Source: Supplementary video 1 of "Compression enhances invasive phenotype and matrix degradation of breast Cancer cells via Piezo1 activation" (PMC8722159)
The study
The authors culture human breast cancer cells, press on them from above with a weighted piston resting on a soft 1% agarose disk, and test how the load affects invasion, matrix degradation and calcium signalling, and what part stretch-activated channels play.

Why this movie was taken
It is part of the basic description of calcium during compression. The cells are MDA-MB-231 loaded with the dye Fluo-4/AM (green, brighter when intracellular calcium is higher); no inhibitor or knockdown is mentioned. Single panel, spinning disk confocal, 60X objective. Four cells are outlined in green and labelled Cell-1 to Cell-4; the outlines and labels are added graphics. The first minute is the baseline recording; 600 Pa compression is applied at 60 s and recording continues for another minute. A "Compression" label with a red arrow is present in the last frame. The printed clock runs from 00:00 to 02:00 (min:s) over 81 frames, so about 1.5 s per frame if evenly spaced. Scale bar 50 µm.

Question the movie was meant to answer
Does the Fluo-4 signal in these cells change when compression is applied and, if so, when, in which cells and where within them?

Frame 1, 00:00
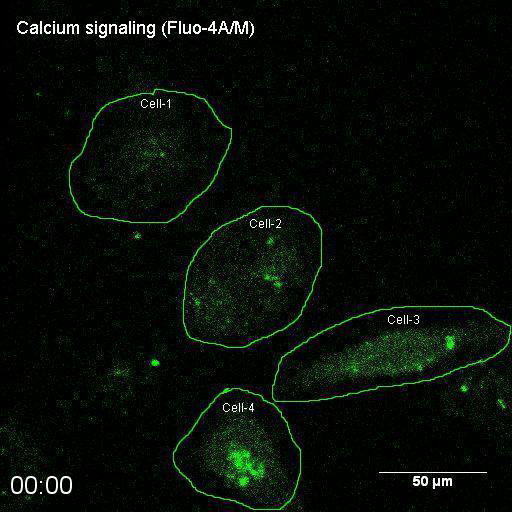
These MDA-MB-231 cells, a highly invasive breast cancer line, are at rest and not yet loaded. Cells like these normally hold cytosolic calcium near 100 nM, against millimolar levels outside and a large store in the endoplasmic reticulum, by pumping the ion out across the plasma membrane and into the ER. That steep gradient means a brief opening of channels can raise calcium within seconds. The experiment asks whether flattening the cells under 600 Pa does this, with stretch-activated channels such as Piezo1 as plausible entry routes; release from the ER could add to any rise.

Fluo-4 is weak in all four outlined cells, as expected for low resting calcium. Cell-1 is barely above background and Cell-2 is faint with a few puncta, while Cell-3 has a diffuse signal along its thicker body that fades toward its ends. Cell-4 carries a bright cluster of spots near its middle, probably dye trapped in vesicles or other organelles rather than a cytosolic calcium signal. Because Fluo-4 is read at one wavelength, these differences may reflect dye loading or cell thickness as much as calcium, so each cell is best compared with its own baseline.

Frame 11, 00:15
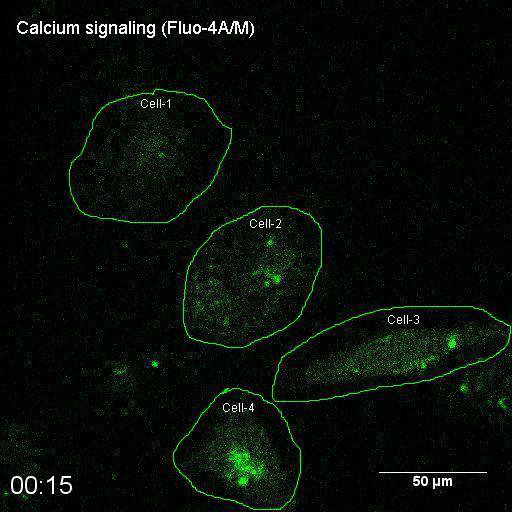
The unloaded cells show no calcium spike or spreading wave over these 15 s, so entry and leak are probably being balanced by pumping into the ER and out of the cell. Diffuse Fluo-4 stays low and level in Cell-1 and Cell-2. Cell-3 is the exception: its signal falls by about a fifth along the body within the first 6 to 8 s and then levels off, and the upper part of Cell-4's core dims by a smaller amount. Bleaching of dye as illumination starts could explain this, but Cell-1 and Cell-2 do not share it, so Cell-3 may also be clearing slightly raised calcium left from handling.

The fine arrangement of bright puncta changes too, in Cell-2. The small group near its middle rearranges over a few micrometres and a spot near its edge fades from view, while the surrounding cytoplasm does not brighten. This fits dye-filled vesicles or other organelles being moved, probably along microtubules, or slipping out of the optical section. Tiny local calcium releases cannot be excluded, but Cell-4's cluster persists almost unchanged, far longer than such release events usually last, which supports the trapped-dye reading there.

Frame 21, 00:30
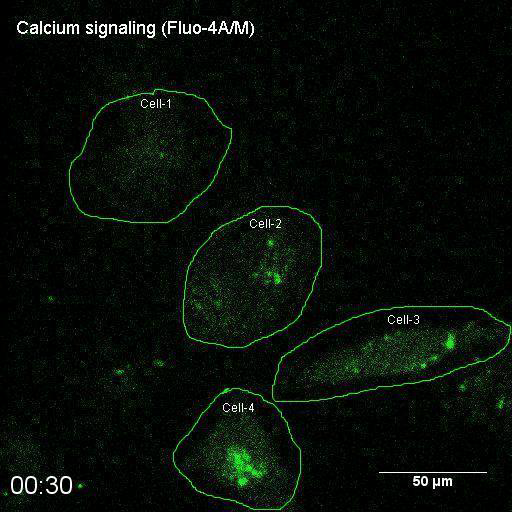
The four outlined cells remain at resting calcium halfway through the unloaded minute. Diffuse Fluo-4 shows no spike, wave or sustained climb in any of them, and Cell-3 holds the lower plateau it reached in the first seconds, so its early decline has stopped rather than reversed. With no spontaneous oscillation so far, a later cell-wide rise would stand out clearly, though 30 s is too short to rule out slow or infrequent oscillations.

Organelle-scale activity goes on beneath this steady level. In Cell-2, the central puncta regroup over a few micrometres while small spots near the margin brighten and dim between neighbouring frames, without the surrounding cytoplasm following. Vesicle movement through the thin optical section is the simplest explanation, although brief local calcium releases remain possible. Cell-4's cluster again keeps its place and overall form, as expected of dye held in organelles.

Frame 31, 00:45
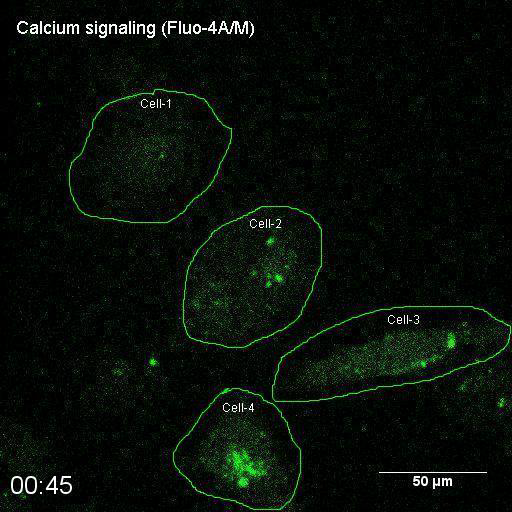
The outlined cells still hold resting calcium 45 s into the unloaded recording: diffuse Fluo-4 neither climbs nor pulses in any of them, so channel leak and pump activity probably remain balanced. This extends the stable baseline against which each cell's response to load can be judged.

The clearest change lies outside the outlined cells, between Cell-2 and Cell-4. A small spot that had been bright since the start dimmed around 00:30; it now regains its brightness within a few seconds, stays bright and shifts by 3 to 4 µm, with no signal spreading around it. An object that fades and returns at nearly the same place fits a dye-filled vesicle in a poorly loaded neighbour, or a loosely attached fragment, bobbing out of and back into the optical section. Local calcium release would normally stay near its channels and fade within about a second.

Cell-2's central puncta separate into more distinct spots and some small spots in Cell-3 fade, while the largest stays in place. Neither cell's cytoplasm follows, again favouring organelle movement or focus over a calcium signal.

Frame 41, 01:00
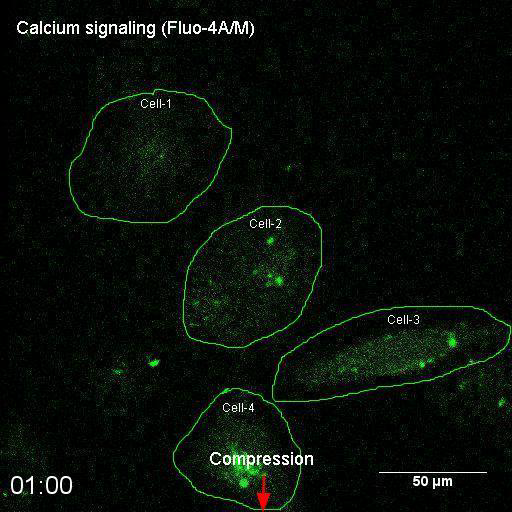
The cells complete the unloaded minute at resting calcium, and the 600 Pa load is marked as arriving just now. Diffuse Fluo-4 shows no wave or sustained climb in Cell-1, Cell-2 or Cell-3 up to this moment. The same holds for the visible parts of Cell-4, although the added label now hides some of its cluster.

The absence of a rise at onset does not argue against stretch-activated entry. Channels such as Piezo1 are known to open within milliseconds of membrane tension, but the soft agarose may pass the load on gradually, and calcium must build up against buffering and pumping before Fluo-4 visibly brightens. The next few seconds are therefore the real test.

Cell-2's puncta shift only slightly. The spot between Cell-2 and Cell-4 changes shape but stays bright throughout, which further favours trapped dye or a fragment over a brief calcium release.

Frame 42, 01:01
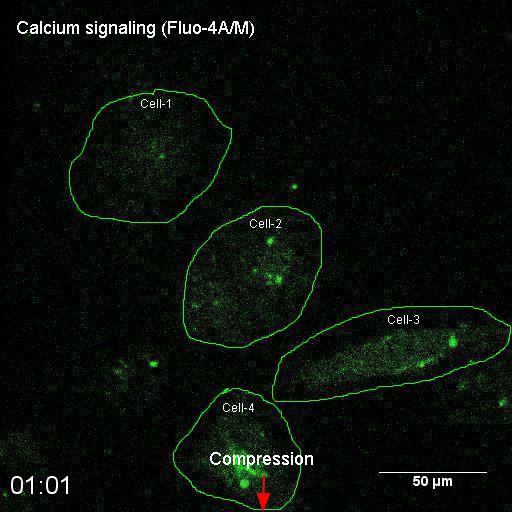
The cells show no clear calcium response in the first second or so under load. Cell-1, Cell-2, Cell-3 and the visible part of Cell-4 keep diffuse Fluo-4 within a few per cent of baseline. Stretch-activated channels could already be open, but entry may still be too small for the dye to report against buffering and pumping, or the agarose may not yet have passed on the full load.

The main bright puncta in Cell-2 and Cell-3 hold their positions to within about a micrometre, so the load has not yet visibly dragged the cells sideways or carried these organelles out of the optical section. The small spot near Cell-1's centre has sat in the same place since the first frame and only flickers in brightness, so it is no response to load. Between Cell-1 and Cell-2, a spot moves about 9 µm in this one frame, continuing a drift of 7 to 12 µm per frame over the preceding seconds. At 5 to 8 µm/s it is too fast for typical motor transport and is probably a fragment floating in the medium.

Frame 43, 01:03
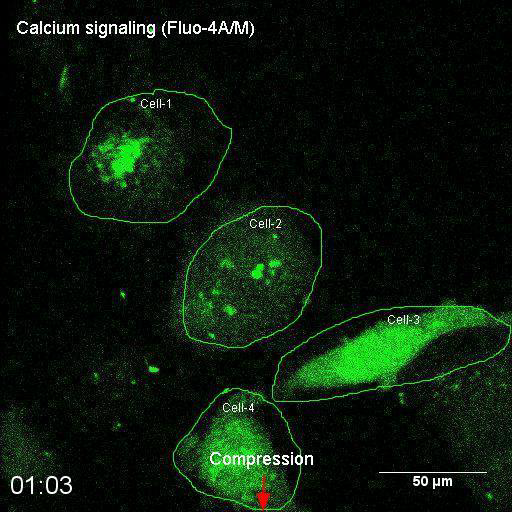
The cells respond within about 3 s of the load, and they do so together. Between one frame and the next, diffuse Fluo-4 rises at least five-fold through Cell-3's body, whose brightest part reaches the display ceiling, about four-fold in the upper part of Cell-4's core and about two-fold in Cell-2's cytoplasm. Unoutlined neighbours to the left of Cell-4 and below Cell-3 brighten in the same step. Cell-1 gains a dense patch of bright granules beside its centre, with a rise of about half elsewhere. The broad signals fit a rapid cytosolic calcium rise, probably entry through stretch-activated channels such as Piezo1, perhaps amplified by ER release. No wavefront is resolved, so the source cannot be located, and the simultaneous onset gives no sign of one cell triggering the next.

The load also changes which layer of the cells is imaged. Puncta patterns are replaced in every cell, Cell-2's signal extends several micrometres beyond its left margin, and Cell-3's now crosses its upper outline while leaving a dark area along its lower side. Flattening or refocusing could therefore account for part of the brightening, and probably for most of Cell-1's granules, which resemble dye-filled organelles. A decline while the new pattern stays in place would favour calcium.

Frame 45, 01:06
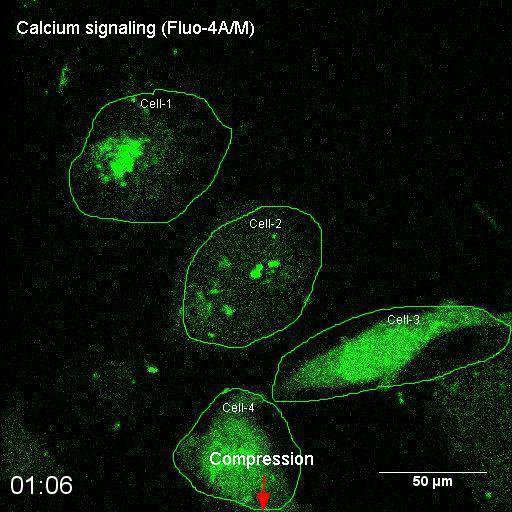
Cell-2's calcium signal dips a few seconds after it rose, and Cell-3's dips with it, but the start of recovery is not yet secure. Diffuse Fluo-4 holds through 01:04, then falls by about a third in Cell-2's cytoplasm and by a tenth or more in Cell-3, all in the last frame. Their main puncta and Cell-3's new shape stay within about a micrometre, so a large focus shift is unlikely. The beginning of pumping into the ER and out of the cell, with stretch-activated channels inactivating, would produce such a fall; so would a short-lived fluctuation, and a single frame cannot separate them.

Cell-3's ends appear to fade more than a broad oval in its middle, but the oval is partly at the display ceiling, so its loss is probably underestimated. The oval may be the nucleus or simply thicker cytoplasm. Cell-4's rounded core holds nearly level, dimming by less than a tenth. Cell-1's granule patch persists and the faint signal around it does not change, as expected if the granules are dye-filled organelles and the rest of the cell responded only weakly.

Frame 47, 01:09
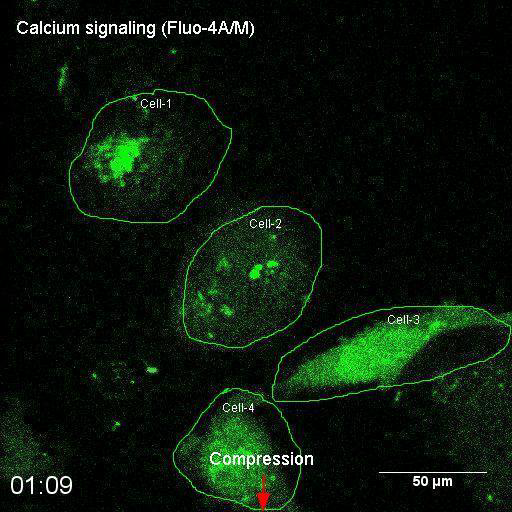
Cell-4 begins to lower its calcium about 9 s into the load, while Cell-3 fluctuates around a slowly falling level; both still hold far more Fluo-4 signal than before loading. Cell-4's rounded core dims by about a tenth, ending its plateau, as expected if pumps start to outpace a waning entry. Cell-3's signal rises at 01:07, across the central oval and more strongly in its tapering lower end, then falls back by 01:09. Because oval and end move together, there is no sign of a separate nuclear delay.

Cell-2 regains about a quarter of its cytoplasmic signal after the dip at 01:06, so that dip was not the start of a steady recovery. Brief changes of this kind could be uneven calcium entry or small changes in the optical section. Cell-2's puncta shift by only about half a micrometre, but granules show up more clearly in poorly loaded material to the left of Cell-4, so a slight focus change may contribute. Cell-1's granule patch stays nearly level without a cell-wide change, as expected of organelle-held dye.

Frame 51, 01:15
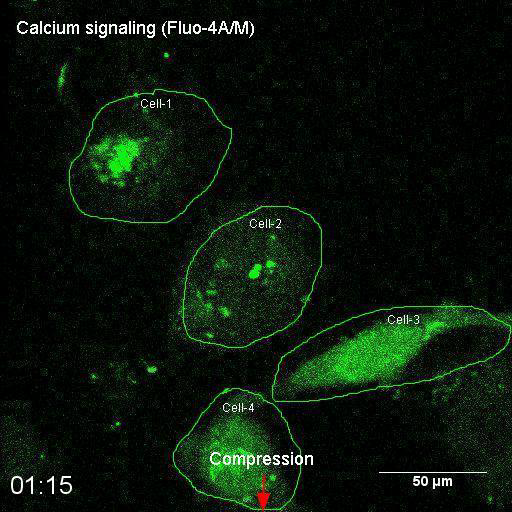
Cell-3 and Cell-4 still hold raised calcium 15 s into the load and are lowering it gradually. Cell-3's Fluo-4 recovers a little around 01:12 and then falls, ending about a tenth lower over these 6 s, with its narrow upper extension losing about a fifth; Cell-4's core also ends about a tenth lower. Their bodies remain about three to four times brighter than before loading. Such a slow early decline suggests that continuing entry, perhaps through channels not fully inactivated or through store-operated channels, still nearly balances the pumps.

Cell-3's central oval is still distinct from its tapering end, and both dim in step, so the oval could equally be the nucleus or a thicker part of the cell. Diffuse signal in the neighbour to the left of Cell-4 also weakens and a small spot beneath Cell-3 fades, so slight refocusing or bleaching may contribute to the decline. Cell-2's cytoplasm drifts down without a clear second rise, and its larger puncta, like Cell-1's granule patch, persist, as expected of organelle-held dye.

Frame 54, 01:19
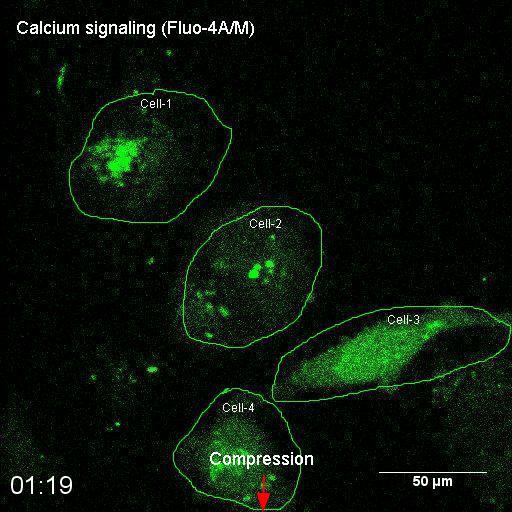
Cell-4 now clears calcium quickly: diffuse Fluo-4 in its core falls by about a third over these 4 s, faster than at any time since the load, leaving its small bright granules and streaks standing out more. Cell-3 lags behind. Its body dims by only about a tenth, with a slight recovery on the way, and its narrow upper extension loses about a fifth. Pumps in Cell-4 probably now clearly outpace residual entry, while Cell-3 still has more entry or extrudes calcium more slowly.

Cell-2's main puncta and Cell-1's granule patch persist in place, so a large focus shift is unlikely. Bleaching alone also fits less well, since it should dim these organelles too, although their near-saturated signal could hide a small loss. Diffuse signal in the unoutlined neighbours beside Cell-4 and below Cell-3 weakens too, which could mean shared calcium recovery or a small focus change. Cell-2's cytoplasm drifts slightly lower, with no clear new response.

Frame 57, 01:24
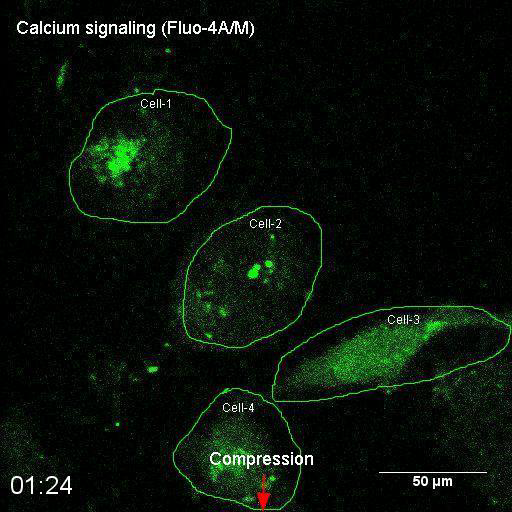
Cell-3 now clears calcium faster than over the previous interval, about 24 s into the load. Its Fluo-4 is nearly level at first, then falls by about a quarter over the last two frames, across the body, the tapering lower end and the central oval alike, though the cell stays well above its unloaded level. Cell-4's core loses about a quarter as well. Pumps into the ER and out of the cell probably outpace a waning entry, and the shared fall in Cell-3's oval and surrounding cytoplasm gives no sign of a separate nuclear delay. Cell-2's central cytoplasm also dims and reaches about its unloaded level, making it the first responding outlined cell to do so.

Part of this loss may not be calcium. Cell-2's small puncta near its margin and the outer granules of Cell-1's patch weaken too, while Cell-2's largest pair and the bright spot at Cell-3's upper bend persist in place, so a slight focus change or bleaching is hard to exclude. No cell shows a second rise.

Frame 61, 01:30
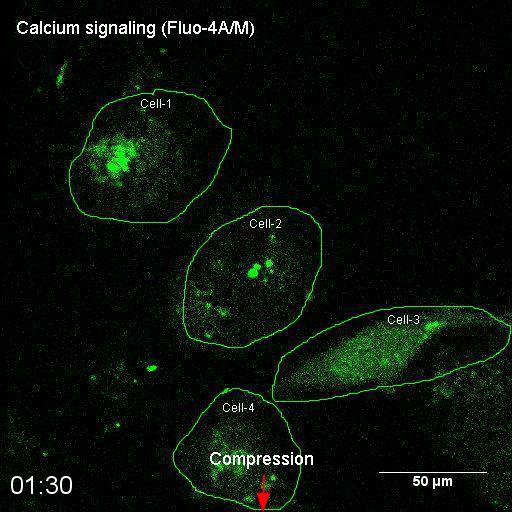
Cell-3 still holds raised calcium 30 s into the load, and it interrupts its decline with a brief rebound. Its Fluo-4 climbs over three successive frames to 01:28, by about a fifth in the central oval and a quarter in the tapering end, then drops in the last frame to slightly below the 01:24 level. The body rises together while the puncta stay in place; the upper part of Cell-2 brightens briefly too, but Cell-4 and Cell-1 do not. That pattern does not fit a flicker of illumination or focus across the field. A small renewed pulse of calcium entry or ER release is a simpler reading, although a slight local change in how Cell-3 is pressed cannot be excluded. No wave or local starting point appears.

Cell-4 gives the steadier trend: its diffuse core falls by a further third and is back to about its unloaded level, while granules and streaks remain, consistent with pumps lowering cytosolic calcium. Diffuse signal in the neighbour to the left of Cell-4 also weakens, and parts of Cell-1's granule patch dim in the last frame, so slight refocusing or bleaching may contribute. Cell-2's largest puncta stay in place and its cytoplasm ends faint.

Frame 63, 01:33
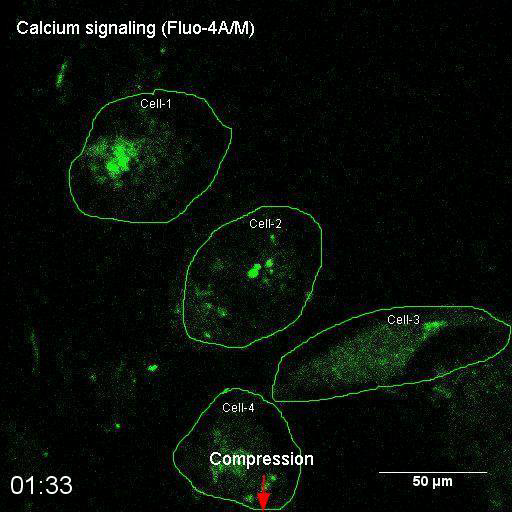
Cell-3 takes its steepest step down in calcium about 31 s into the load and does not rebound this time. Its Fluo-4 falls across the body by 01:31 and a little further by 01:33, a loss of about 40% in the central oval and 30% in the tapering lower end within 3 s, though both are still above their unloaded level. Pumps into the ER and out of the cell are probably now clearly outpacing a waning entry.

The central oval loses more than the tapering lower end and now stands out less. Late clearance from the nucleus could explain this, but a thick region losing cytosolic signal, or a slightly different optical section through it, would look similar. The thin streak that appears in the poorly loaded area left of Cell-4 arrives abruptly and alone, so it is probably a drifting fragment and says nothing about the cells. The shrinking of one of Cell-2's central puncta could be a slight focus change or organelle movement.

Cell-4's core dims only slightly, now at or just below its unloaded level. Cell-1's granule patch and Cell-2's largest puncta persist, with no new cytosolic rise.

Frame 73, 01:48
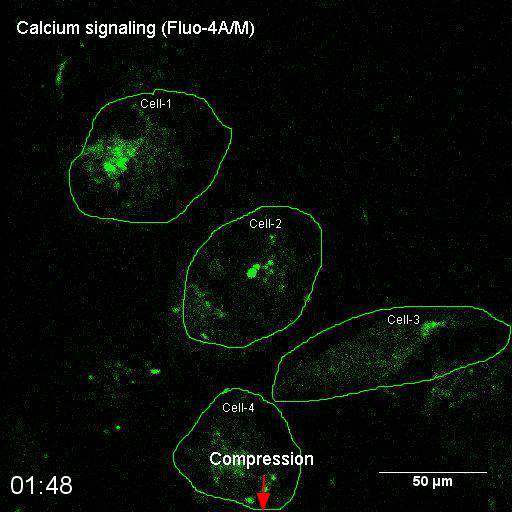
Cell-3 now completes its calcium recovery, about 48 s into the load. Its diffuse Fluo-4 falls across the body, mostly between 01:33 and 01:40, then more slowly, without the rebound seen near 01:28. Pumps into the ER and out of the cell probably remove calcium faster than it enters, with removal slowing as the level drops. The load label remains, so recovery under maintained pressure would fit channel inactivation or adaptation.

The fall does not stop at the unloaded level. The middle of Cell-3 passes it around 01:36 and ends about a third lower, and Cell-4's core and Cell-2's cytoplasm are also dimmer than before the load. A shared undershoot more probably reflects bleaching, dye loss or the changed optical section than calcium below rest.

The central oval merges with the surrounding cytoplasm. Late nuclear clearance remains possible, but a thick region would also lose contrast as the whole cell dims. The bright spot at Cell-3's upper bend, Cell-2's largest punctum and the fixed fragments outside the cells persist with modest dimming, so bleaching or defocus alone is unlikely to explain the whole decline. Cell-1's granule patch loosens and dims slightly. The neighbour below Cell-3 fades, leaving granular signal, as expected if cytosolic calcium falls while organelle-held dye stays.

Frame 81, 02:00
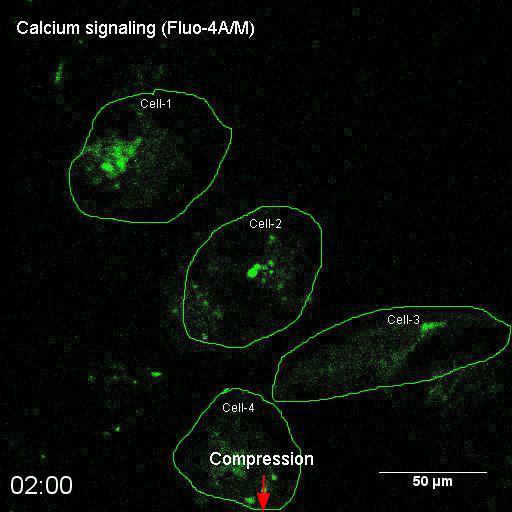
The cells settle into a near-steady low Fluo-4 state over the last 12 s under load. Cell-3's diffuse signal stays almost level, with changes no larger than the flicker between neighbouring frames, and Cell-4's core dims by less than a tenth. The fast phase of recovery is therefore over: pump removal and residual entry are probably close to balance again, with no second rise to suggest oscillation or renewed channel opening.

Cell-2's largest punctum stays in place, while Cell-1's granule patch shrinks and dims by about a tenth without any change in the faint cytoplasm around it, as expected of organelle-held dye that is bleaching or moving slightly out of focus. Cell-3's bright spot narrows into a streak, probably an organelle cluster shifting or a slight focus change.

The pattern of puncta seen before loading has not returned, so the cells are probably still being imaged in a different layer. The middle of Cell-3, Cell-4's core and Cell-2's cytoplasm end about 40% below their unloaded signal, so resting calcium has probably been regained but cannot be read directly. The transient in Cell-2, Cell-3 and Cell-4 fits load-triggered entry that adapts, but without channel inhibition this movie cannot identify the source.

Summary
These MDA-MB-231 cells normally keep cytosolic calcium low by pumping it into the ER and out of the cell, so brief channel opening can raise it within seconds. From 00:00 to 01:00, unloaded, the outlined cells held low Fluo-4 signal, steady after a small early decline in Cell-3, while small puncta, probably dye-filled organelles, rearranged. Load was marked at 01:00; no clear change followed at 01:01. By 01:03, in one frame step, diffuse signal had risen at least five-fold in Cell-3, about four-fold in Cell-4's core and two-fold in Cell-2; Cell-1 mainly gained a granule patch, and unoutlined neighbours brightened too. The imaged layer changed in the same step, so flattening or refocusing probably contributed. The cells then recovered at different paces: Cell-2's cytoplasm was near its unloaded level by about 01:24 to 01:30 and Cell-4's core by 01:30, while Cell-3 lost about two thirds of its signal by 01:30, with a brief cell-wide rebound to 01:28, and passed its unloaded level around 01:36 to 01:42. All three levelled off by 01:48 to 02:00. This fits a calcium transient, with pumps overtaking entry that wanes as stretch-activated channels inactivate or cells adapt. The source remains a guess, because no channel was blocked.

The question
Partly answered. Fluo-4 signal does change after compression: it is nearly flat up to 01:01, up everywhere by 01:03, still high in Cell-3 at 01:24, and low by 02:00. The rise is strongest in Cell-3, throughout its body and brightest in a central oval that reaches the display ceiling, clear in Cell-4's core, and two-fold in Cell-2's cytoplasm. Cell-1's increase is mostly in granules. No wavefront or starting point is resolved. The changed puncta and Cell-3's new shape mean the size of the calcium rise cannot be separated from a focus shift. In the paper's second movie, with the protein sensor G-GECO, granular signal likewise appears in all five outlined cells in the first load frame while the cell-free background also jumps, so an imaging change at loading is a real concern. The later decline, at different times in different cells while the largest puncta and fixed fragments persist, favours real calcium. Final signal about 40% below the unloaded level in Cell-2, Cell-4's core and mid Cell-3 suggests some bleaching or focus loss as well.

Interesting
First, unoutlined neighbours left of Cell-4 and below Cell-3 jump in the same frame as the outlined cells and fade by 02:00. More cells probably respond than were selected, though focus could do this; moderate to low confidence. Z-stacks with a calcium-insensitive dye and unbiased segmentation would test it.

Second, recovery takes tens of seconds, and half of the rise is gone about 15 to 18 s after load in Cell-2 and Cell-4 but about 24 s in Cell-3, whereas Piezo1 usually inactivates with a time constant below 20 ms, though slower forms exist (PMC6128688). Store-operated entry or pump capacity may set the pace. Brief membrane injury is another possibility: in osteoblasts, probe indentation that only deformed the membrane gave local calcium rises, while penetration gave whole-cell transients (PMC4168753). Confidence is moderate that recovery is slow and low for the mechanism. Compare GsMTx4, calcium-free medium, thapsigargin and a membrane-impermeant dye, and release and reapply the load.

Third, Cell-3 rebounds by about a fifth between 01:24 and 01:28 across its body while Cell-4 keeps falling. This could be a second small calcium pulse under constant load; low to moderate confidence. Longer recordings of many cells would show whether such pulses recur. Its central oval, brightest at 01:03 to 01:04 and merged with the cytoplasm by 01:48, may be the nucleus or a thick region; a nuclear stain would decide.

